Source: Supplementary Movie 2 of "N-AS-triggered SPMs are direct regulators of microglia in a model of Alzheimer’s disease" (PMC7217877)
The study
The authors study N-AS, a molecule made from acetyl-CoA and sphingosine, and its relation to COX2 acetylation, lipid mediators and microglial function, using mice and cultured cells with or without amyloid β (Aβ).

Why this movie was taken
It is one of six conditions in a live-cell phagocytosis assay, combining no Aβ or Aβ with no N-AS, N-AS, or N-AS plus the 5-LOX inhibitor zileuton. Here SV40-immortalized human microglia received N-AS (2.5 µM, 2 h) without Aβ or zileuton. FITC beads (green), precoated with serum, were then added and imaging began immediately. Single panel: a cell in greyscale transmitted light, with the green bead signal overlaid. Laser scanning confocal microscope; the methods give one image every 5 min for 2 h. The file has more frames than this implies, so the time per frame is uncertain; no clock is printed. Scale bar 30 µm.

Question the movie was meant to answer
What contact, if any, does the cell have with the beads over time, does it take any up, and how many?

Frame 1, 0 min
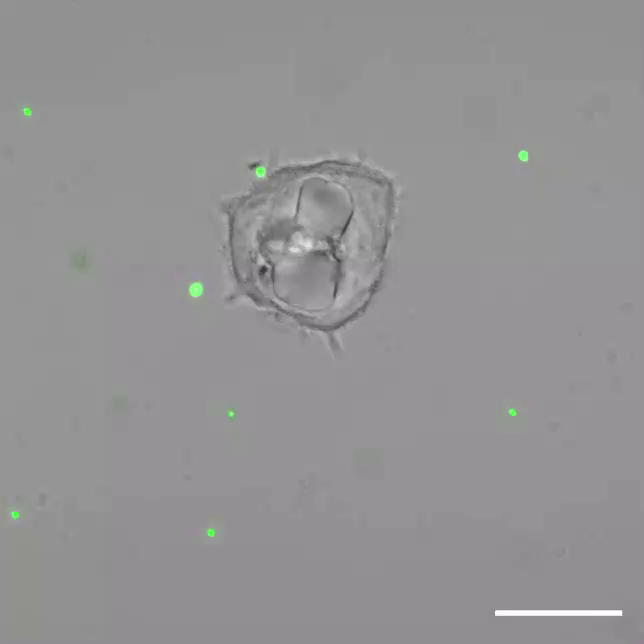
A microglial cell, the brain's resident phagocyte, is being offered serum-coated FITC beads as stand-ins for debris or Aβ. Phagocytosis in such cells generally begins when surface receptors bind a particle; serum proteins on these beads probably supply the ligands. Actin then pushes membrane around the particle, and the resulting phagosome moves inward and matures. N-AS was given beforehand, without Aβ, so the movie probes how a treated but otherwise unchallenged cell handles beads. One cell alone cannot show that N-AS causes what follows.

The cell is attached and spread to about 40 µm, with a thin rim bearing short, spiky protrusions that could probe nearby surfaces. Two large, smooth-outlined bodies flank a cluster of bright granules, probably vesicles. The bodies could be paired nuclei or big vacuoles; transmitted light alone cannot settle this.

Uptake has not visibly begun: of eight FITC beads in view, none lies within the cell outline. One sits against the cell margin beside a small dark particle, so it is touching or nearly so, though whether receptors hold it is unknown. Another lies several micrometres away, near a short process but apparently free. The remaining six are well beyond reach, so capturing them would require cell extension, migration or bead drift.

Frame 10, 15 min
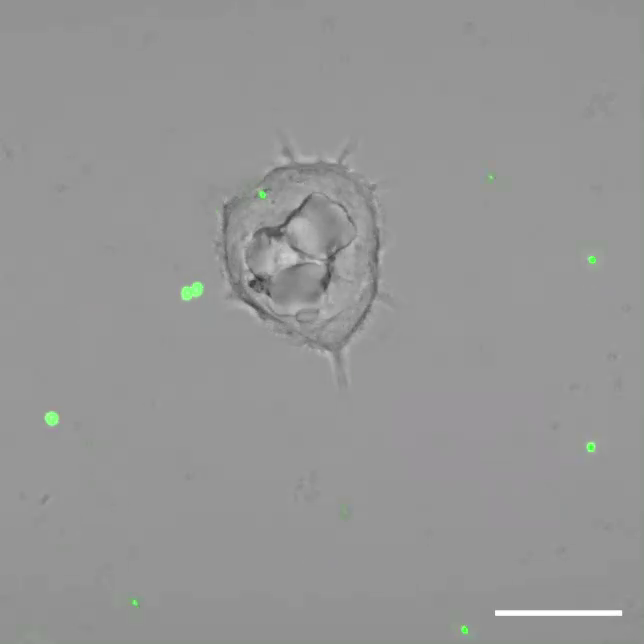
The microglial cell has probably begun taking up its first bead. The bead kept within about 2.5 µm of its starting place at the margin for about 7 min, consistent with receptor tethering. By 13 min a bead appeared inside the cell outline, where it remains about 3 µm from the edge. Around 10 min no sharp bead was visible there, only faint FITC signal beside a pale, rounded body about 7 µm across, so its identity is inferred. A dark speck now lies beside it, as the dark particle did at the margin, which favours the same bead. The pale body may be a membrane ruffle or bleb engulfing it, but passing debris is possible. A bead lying on top of the cell would look similar, so deeper inward transport would strengthen the case.

A second small bead touched the neighbouring margin at 10 min; only a faint trace remains there, so its capture is unproven. The bead just beyond reach has not moved, probably stuck to the substrate, and another now adjoins it.

The cell lengthened its rear-like process from about 6 to 10 µm. Its internal bodies reshaped into three or more lobes, favouring vacuoles over the paired nuclei suggested earlier.

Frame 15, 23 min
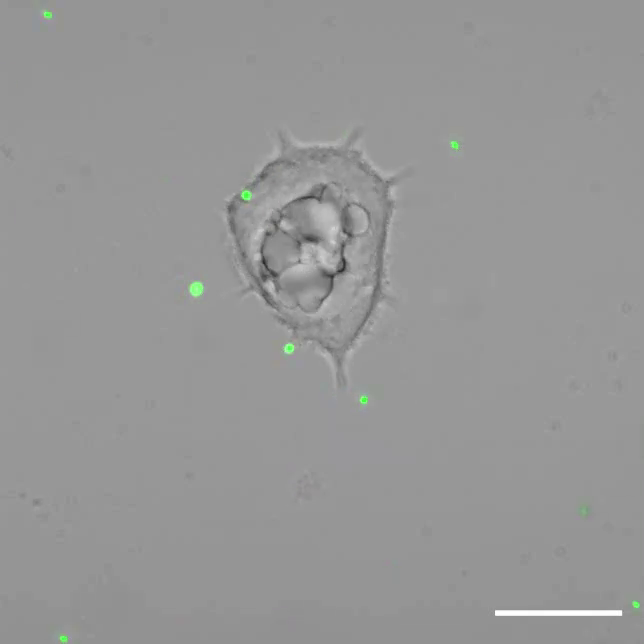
The microglial cell still holds its one captured bead, but is not carrying it inward. The bead slid gradually about 4 µm toward a corner of the cell, staying just inside the margin and farther from the vacuoles. That weakens the case for an inward-moving phagosome: it could be in a peripheral phagosome or riding on the surface membrane.

Other encounters were fleeting. One bead appeared at the tail tip and another between two spikes at the opposite edge, but neither position is still occupied, so binding was weak or these were passing beads. A new bead now lies at or just outside the lower margin. With no second FITC signal inside, the earlier trace was probably not uptake, leaving a count of one probable.

The cell lengthened by advancing its edge opposite the fixed tail, while its flank withdrew from the stationary bead. A vacuole lobe bulged, then rounded into a separate-looking compartment about 6 µm wide, consistent with membrane fission and further favouring vacuoles.

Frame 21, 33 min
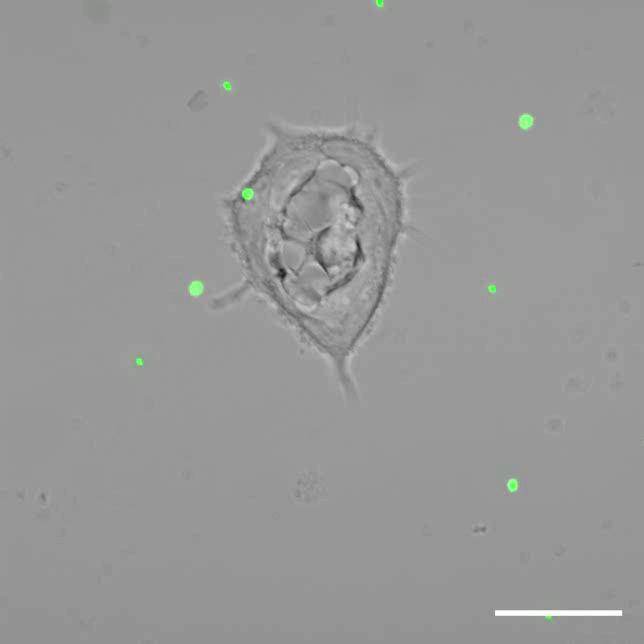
The microglial cell has pushed a stout process toward the stationary bead it earlier withdrew from. For most of the interval this was only a thin spike; by 33 min it is a blunt arm about 9 µm long, ending about 4 µm short of the bead and slightly to one side. Such fast growth probably reflects local actin assembly, but it could be random probing rather than targeting.

The captured bead wandered only 1–2 µm and remains in its corner of the cell. It is firmly held, but inward phagosome transport is still absent. Beads at the tail base and leading margin around 25 min, and one beside the captured bead's corner at 32 min, all vanished, as did the one at the lower margin. Contact thus rarely led to retention, and the count stays at one probable.

The leading edge and one flank advanced about 3 µm. The vacuoles regrouped around a granular core, and the rounded lobe is no longer distinguishable, so my earlier suggestion of fission is doubtful.

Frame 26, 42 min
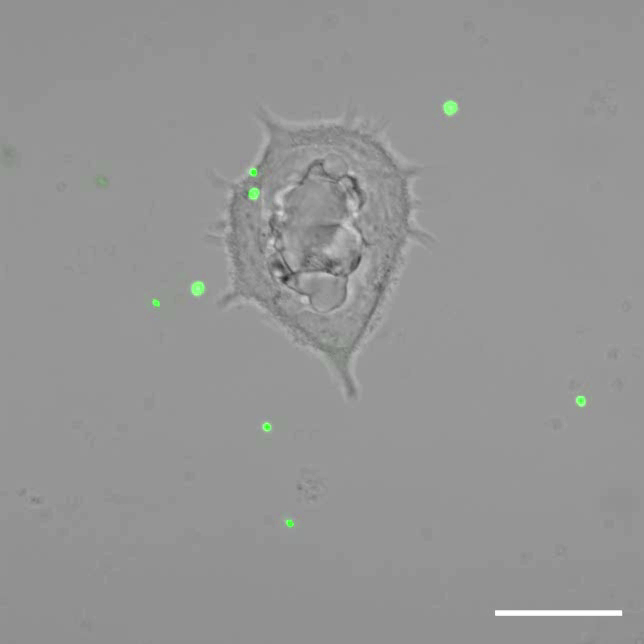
The microglial cell may be catching a second bead at the site where it already holds the first. A smaller FITC bead reached the concave margin beside the captured bead by 40 min, then shifted about 1–2 µm inward by 42 min, and now lies on or just inside the edge. Receptor binding followed by early engulfment would fit, but earlier visitors vanished, so the count stays at one probable uptake plus one candidate.

The first bead moved only 1–2 µm toward the vacuoles, too little to show phagosome transport. Because some neighbouring frames are identical, these timings are loose.

The arm near the stationary bead shortened slightly rather than reaching it, while the adjoining flank spread outward about 4 µm, favouring general spreading and probing over targeted capture. The opposite edge also widened about 2 µm, and new spikes formed. Vacuole lobes swelled, shrank and reappeared, suggesting continued remodelling. Faint FITC haze at the tail base is probably an out-of-focus bead, with no established contact.

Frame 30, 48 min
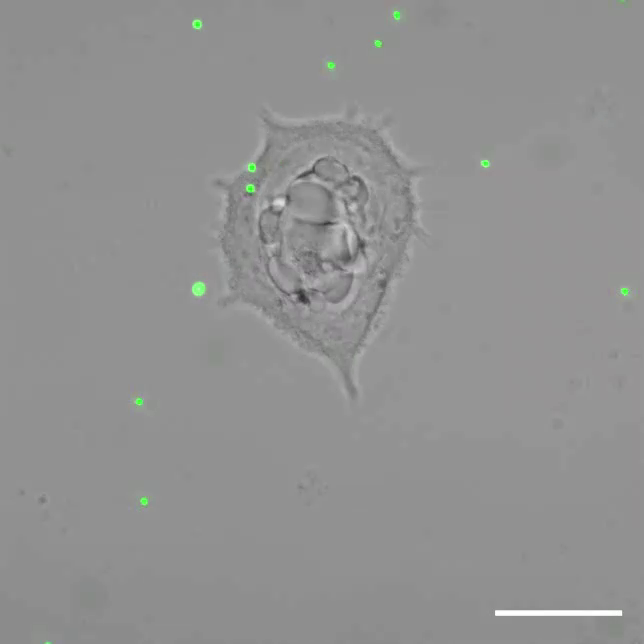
The microglial cell is now holding two beads, which strengthens the case for the second capture. The newer bead has kept its place at the concave margin while nearly all the free beads around the cell were replaced, so it is probably bound by receptors rather than passing. It still lies on or just inside the edge, so engulfment is unproven: one probable uptake and one retained candidate. Both beads shifted about 1 µm together, keeping roughly 5 µm apart, as if carried by the same cortex or membrane, and neither was transported toward the cell centre. They now look alike in size, so the second bead's earlier smaller appearance was probably a matter of focus.

The cell flank crept about 1 µm outward, but its arm did not reach the stationary bead. Around the organelle cluster, rounded lobes swelled and regrouped, consistent with active vacuoles. The two central bodies kept their dividing boundary throughout, but two fluid-filled compartments pressed together would also share a flat wall, so this does not revive the paired-nuclei reading.

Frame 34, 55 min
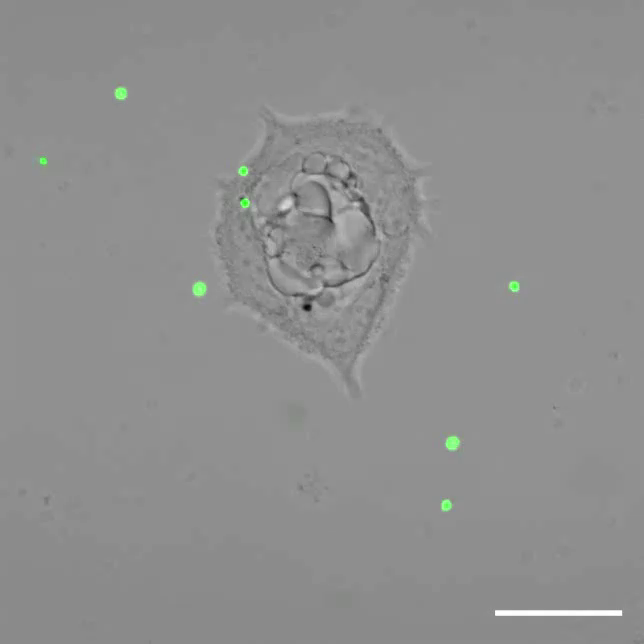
The microglial cell now moves its two beads independently, which argues against my earlier idea that a shared patch of cortex or membrane carries both. Their spacing grew from about 5 to 7.5 µm. The first bead travelled nearly 4 µm along the flank and now lies about 7 µm inside the margin, beside the swollen organelle cluster. Its broader FITC profile midway suggests a change of height. A phagosome drawn inward along the cytoskeleton would fit, but so would surface drift, especially as the flank itself spread about 2 µm outward. The second bead slid about 2 µm but stays on the concave edge, so it is still bound rather than proven engulfed: one probable uptake, one retained candidate.

Around the organelle cluster, smaller lobes gave way to a broad compartment opposite the beads, consistent with vacuole swelling or fusion, and the boundary between the central bodies persists. The stationary bead remains uncontacted, and none of the newly arrived free beads touches the cell.

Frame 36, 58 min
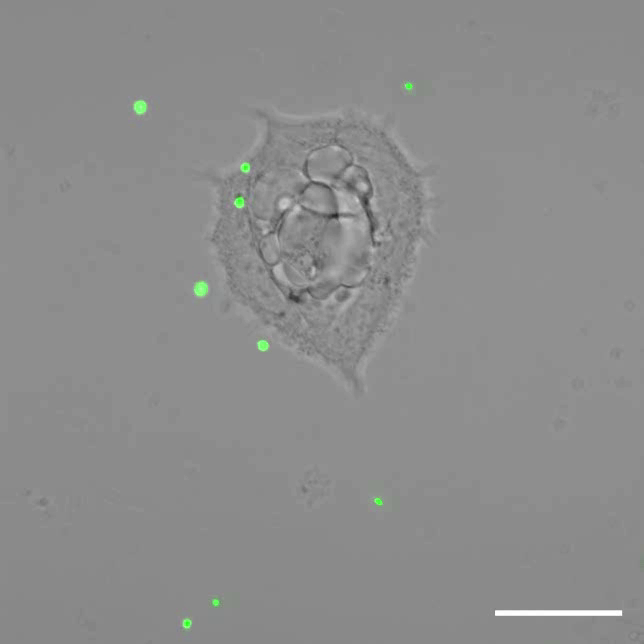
The microglial cell keeps both beads but no longer draws the first one inward. That bead has slipped about 1.5 µm back toward the margin, which weakens the case for directed phagosome transport; a peripheral phagosome jostled by its surroundings, or a bead drifting on the membrane, fits equally well. The second bead shifted only about 1 µm and stays at the concave edge, so the count remains one probable uptake plus one retained candidate.

Elsewhere the cell made another short-lived contact: a small bead touched or nearly touched the flank beside the stationary bead at 57 min and was gone by 58 min. A bead now lies at or just outside the margin nearer the tail, but its binding is untested. A corner spike extended and then thinned, consistent with brief actin-based probing.

Two small lobes beside the organelle cluster gave way to a rounded compartment about 11 µm wide, while the broad one opposite shrank. Vacuole fusion or swelling could explain this, though a focus shift may contribute.

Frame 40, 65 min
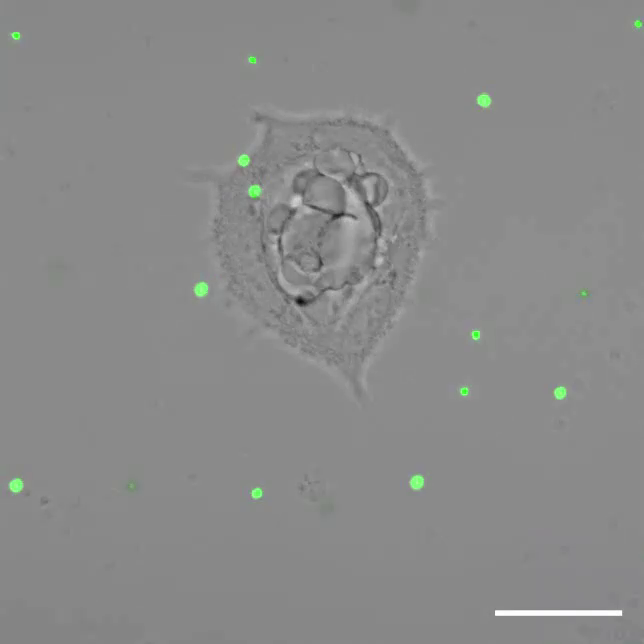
The microglial cell has moved its first bead deeper again, so the earlier slip toward the margin was temporary. The bead travelled about 4–5 µm overall, mostly between 63 and 65 min, and now lies about 8 µm from the nearest edge, close to the organelle cluster. This stop-start motion fits a phagosome pulled by cytoskeletal motors and strengthens the case for uptake, although a bead carried on the upper membrane could move similarly. Its broader FITC profile suggests a change of height or focus, not growth.

The second bead shifted only 1–2 µm and remains on the concave margin, so the count is still one probable uptake plus one retained candidate. The bead near the tail-side margin was gone by 62 min, showing no lasting binding, and the stationary bead remains uncontacted.

The large rounded compartment shrank from about 11 to 8 µm wide by 62 min, then stood broader but fainter by 65 min, and another bulge opposite came and went. Such reversible remodelling weakens my suggestion of lasting vacuole fusion. The corner spike lengthened by about 3 µm, probably through renewed actin assembly.

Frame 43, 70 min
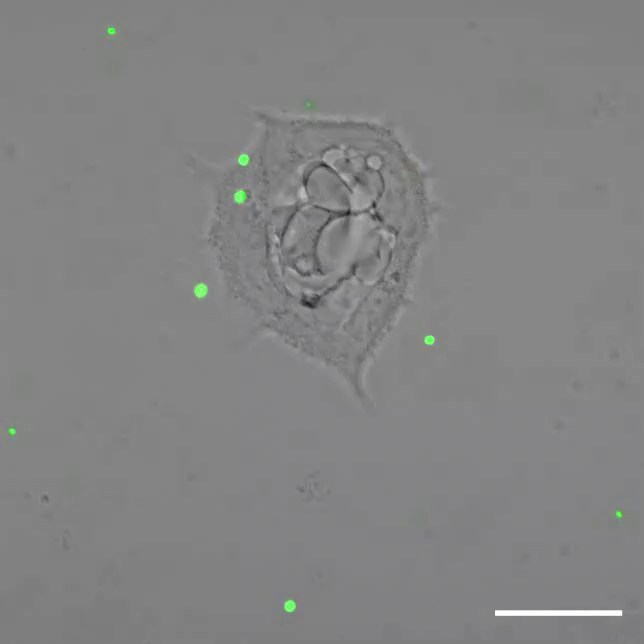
The microglial cell has let its first bead slip back toward the margin. The bead held its deeper position until about 67 min, then moved nearly 4 µm outward by 70 min, leaving it roughly 5–6 µm from the edge. This weakens the case for sustained inward phagosome transport, though bidirectional movement by opposing motors remains possible. A small dark granule stayed beside it at 67 and 70 min, so the two may be linked, but this does not establish that the bead is inside.

The second bead barely moved. The flank seems to have spread slightly around its concave margin, which could be early enclosure or ordinary spreading. The count remains one probable uptake plus one retained candidate.

A blurred FITC bead overlay the opposite flank at 67 min but was gone by 70 min, probably passing above the cell. It shows why overlap alone cannot prove uptake. The stationary bead remains uncontacted.

The peripheral lobes regrouped into fewer, sharply bounded compartments, consistent with continued vacuole remodelling.

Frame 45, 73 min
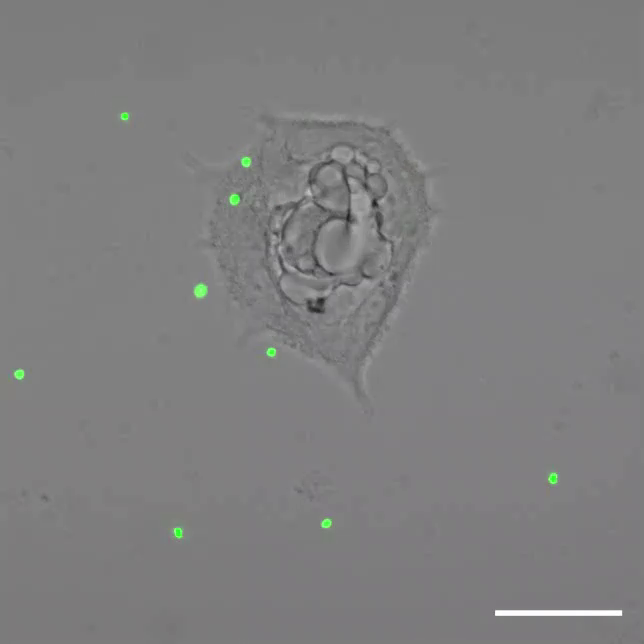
The microglial cell continues to hold both beads without drawing either toward its centre. The first bead drifted another 1–1.5 µm toward the flank and lies about 5–6 µm from the edge, extending its outward slide. A small dark granule still touches its rim, as at 67 and 70 min, so the two seem to travel together. Debris stuck to the bead or a compartment holding both would do this, and a phagosome moving back and forth or a bead on the upper membrane would each fit. The second bead moved under 1 µm at its concave margin, so the count remains one probable uptake plus one retained candidate.

A new bead lies just outside or touching the margin between arm and tail, with no sign yet of binding. The stationary bead remains uncontacted.

The outer cell shape barely changed, but the organelle cluster was reorganised: the upper dividing boundary swung nearly upright, rounded compartments formed beside it, and a pale lobe swelled near the dark granules. Vacuole remodelling is therefore continuing independently of obvious bead delivery.

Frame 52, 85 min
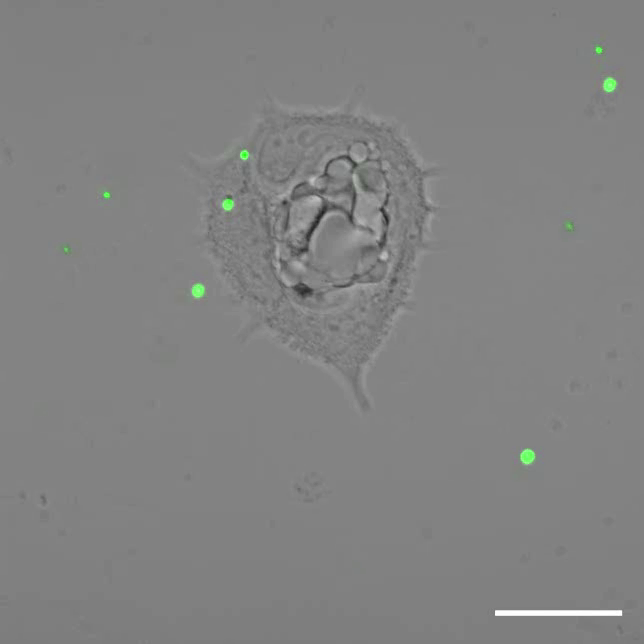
The microglial cell still holds both beads but is moving neither inward, and they keep separating. The first slid gradually about 2 µm further toward the flank; the second moved nearly 2 µm outward and sits right on the concave margin. This weakens my idea that the flank was enclosing the second bead, and surface binding now fits it better. The count stays at one probable uptake plus one retained candidate.

The bead between arm and tail left by 75 min, so it never bound firmly, and the stationary bead remains uncontacted. Faint FITC haze over the vacuoles at the end is probably an out-of-focus bead above the cell.

Several spikes now project from the opposite flank, probably actin-based probes. The central compartment swelled as smaller lobes regrouped. Beside the cluster, an oval outline containing small round spots became clear from about 80 min; it could be the true nucleus with nucleoli, which would favour vacuoles over paired nuclei for the large bodies.

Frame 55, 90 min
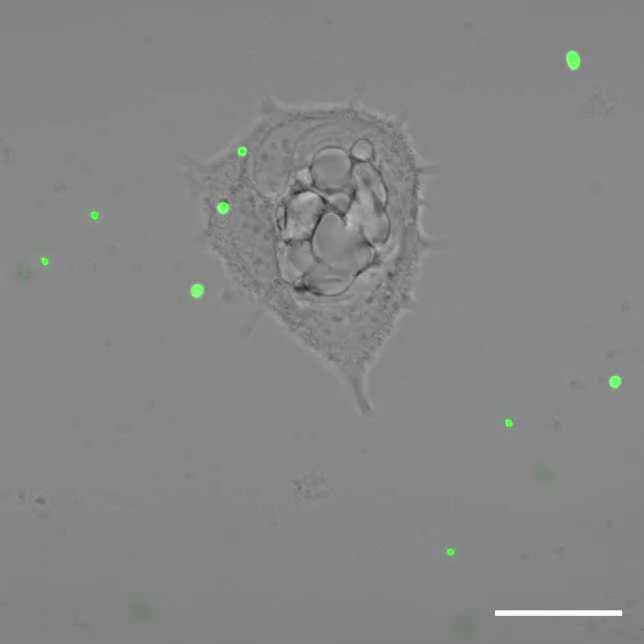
The microglial cell still keeps its two beads near the flank and adds no third. The first bead moved about 1.5 µm one way by 87 min, then about 2 µm back toward the margin, so it is jostling rather than travelling inward. A small dark granule stays against it throughout and follows both moves, which strengthens their link: they could share a peripheral compartment, or debris may simply adhere to the bead. The second bead crept only about 1 µm outward and remains at the concave margin. The count stays at one probable uptake plus one retained candidate.

The FITC haze over the vacuoles was gone by 87 min, supporting a passing bead, and no free bead touches the cell.

A rounded lobe atop the organelle cluster widened steadily from about 6 to 9 µm, and another formed at its lower side, consistent with vacuole swelling or fusion. The possible nucleus outline persists but is fainter, so its identity remains tentative.

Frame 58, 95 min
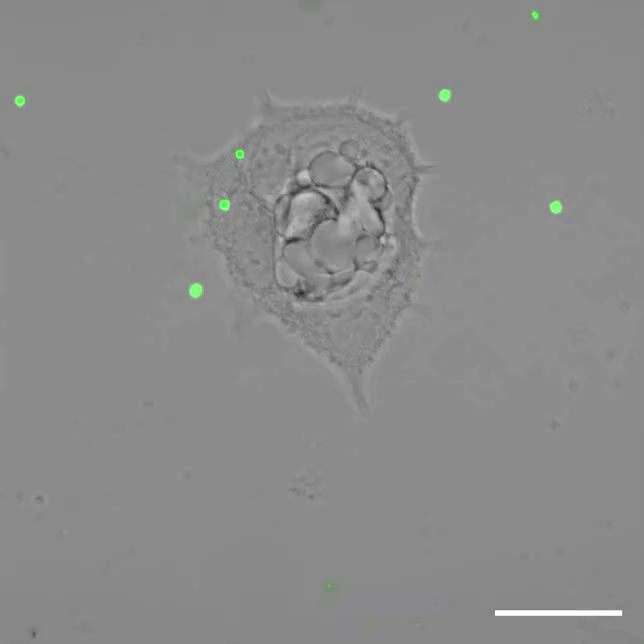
The microglial cell still holds its two beads near the flank, and another encounter on the opposite side failed to last. A small FITC bead reached that margin at 92–93 min, beside a spike, and was gone by 95 min. Those two frames look identical, so this may be a single snapshot of a passing bead rather than a minute of binding.

The held beads moved about 1 µm each, slightly toward one another, and neither approached the cell centre. The dark granule was plain against the first bead at 92 min but faint at 95 min; a turn of the bead or a change of focus could hide it, so one weak image does not break their link. The count stays at one probable uptake plus one retained candidate, and the stationary bead remains uncontacted.

The large lobe atop the organelle cluster lost its round form by 92 min, then a similar one, about 10 µm wide, stood there by 95 min. Beside it, an elongated compartment gave way to rounded ones. The steady swelling I described at 90 min is therefore better read as reversible vacuole remodelling, perhaps exaggerated by focus.

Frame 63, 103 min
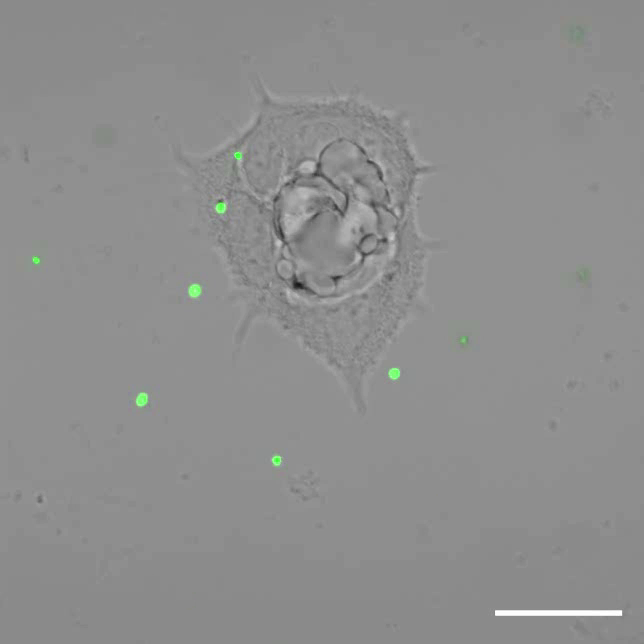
The microglial cell is spreading past its second bead, so that bead now appears about 2–3 µm inside the concave margin. The bead itself moved less than 1 µm while the neighbouring edge and corner advanced. This partly revives the enclosure idea I weakened at 85 min, though the cell could simply be spreading beneath a surface-bound bead. The first bead jostled 1–2 µm back and forth without going deeper. Its dark granule swung from one side at 98 min to the opposite side at 100 min and back by 103 min, so the bead is probably turning with debris attached, whether in a roomy compartment or on the surface. The count stays at one probable uptake plus one retained candidate.

Corner spikes lengthened, and by 103 min a thin process reached several micrometres from the arm region, probably through actin assembly. It does not meet the stationary bead, and the new bead near the tail is about 5 µm away.

The central compartment widened progressively from about 12 to 16 µm while upper lobes regrouped into a larger one, consistent with vacuole swelling or fusion, though earlier enlargements reversed. The possible nucleus outline is clear again beside the second bead, and a fainter spotted oval lies between the first bead and the vacuoles.

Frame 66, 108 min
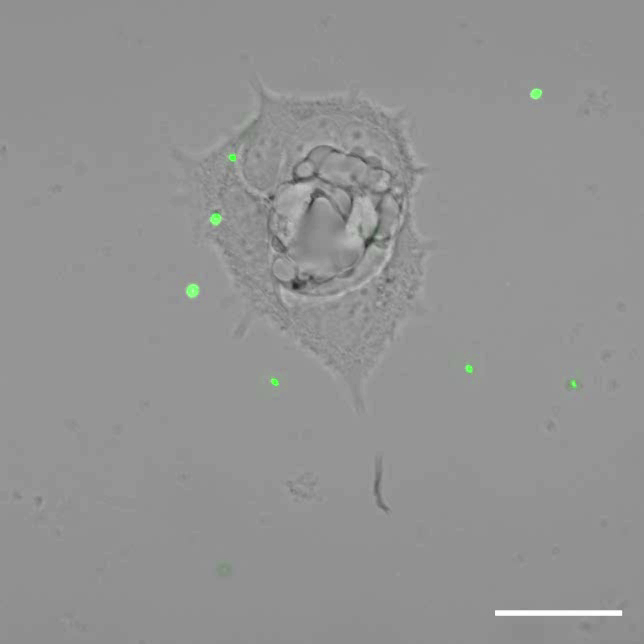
The microglial cell still holds its two beads but is carrying the first along its flank, not inward. That bead barely moved until 107 min, then slid about 3 µm toward the arm by 108 min, staying just inside the margin. Its dark granule changed sides as it went, so the bead turned or rolled; a loose peripheral phagosome or a bead riding on the membrane could do this. The second bead shifted only 1–1.5 µm and stays 3–4 µm inside the concave margin. Enclosure thus remains possible but unproven: one probable uptake plus one retained candidate.

A blurred FITC bead lay at the flank just beyond the first bead at 107 min, and a sharper one overlay the edge opposite the tail; both were gone by 108 min, so they probably never bound. The thin process near the arm withdrew by about 5 µm, suggesting transient probing, and the tail-side bead left without contact.

The large upper vacuole lobe gave way to several smaller ones, while the central compartment became tapered, continuing the reversible remodelling. Round spots now also show within a faint outline above the vacuoles, hinting at several nuclei or one lobed nucleus pushed aside by them.

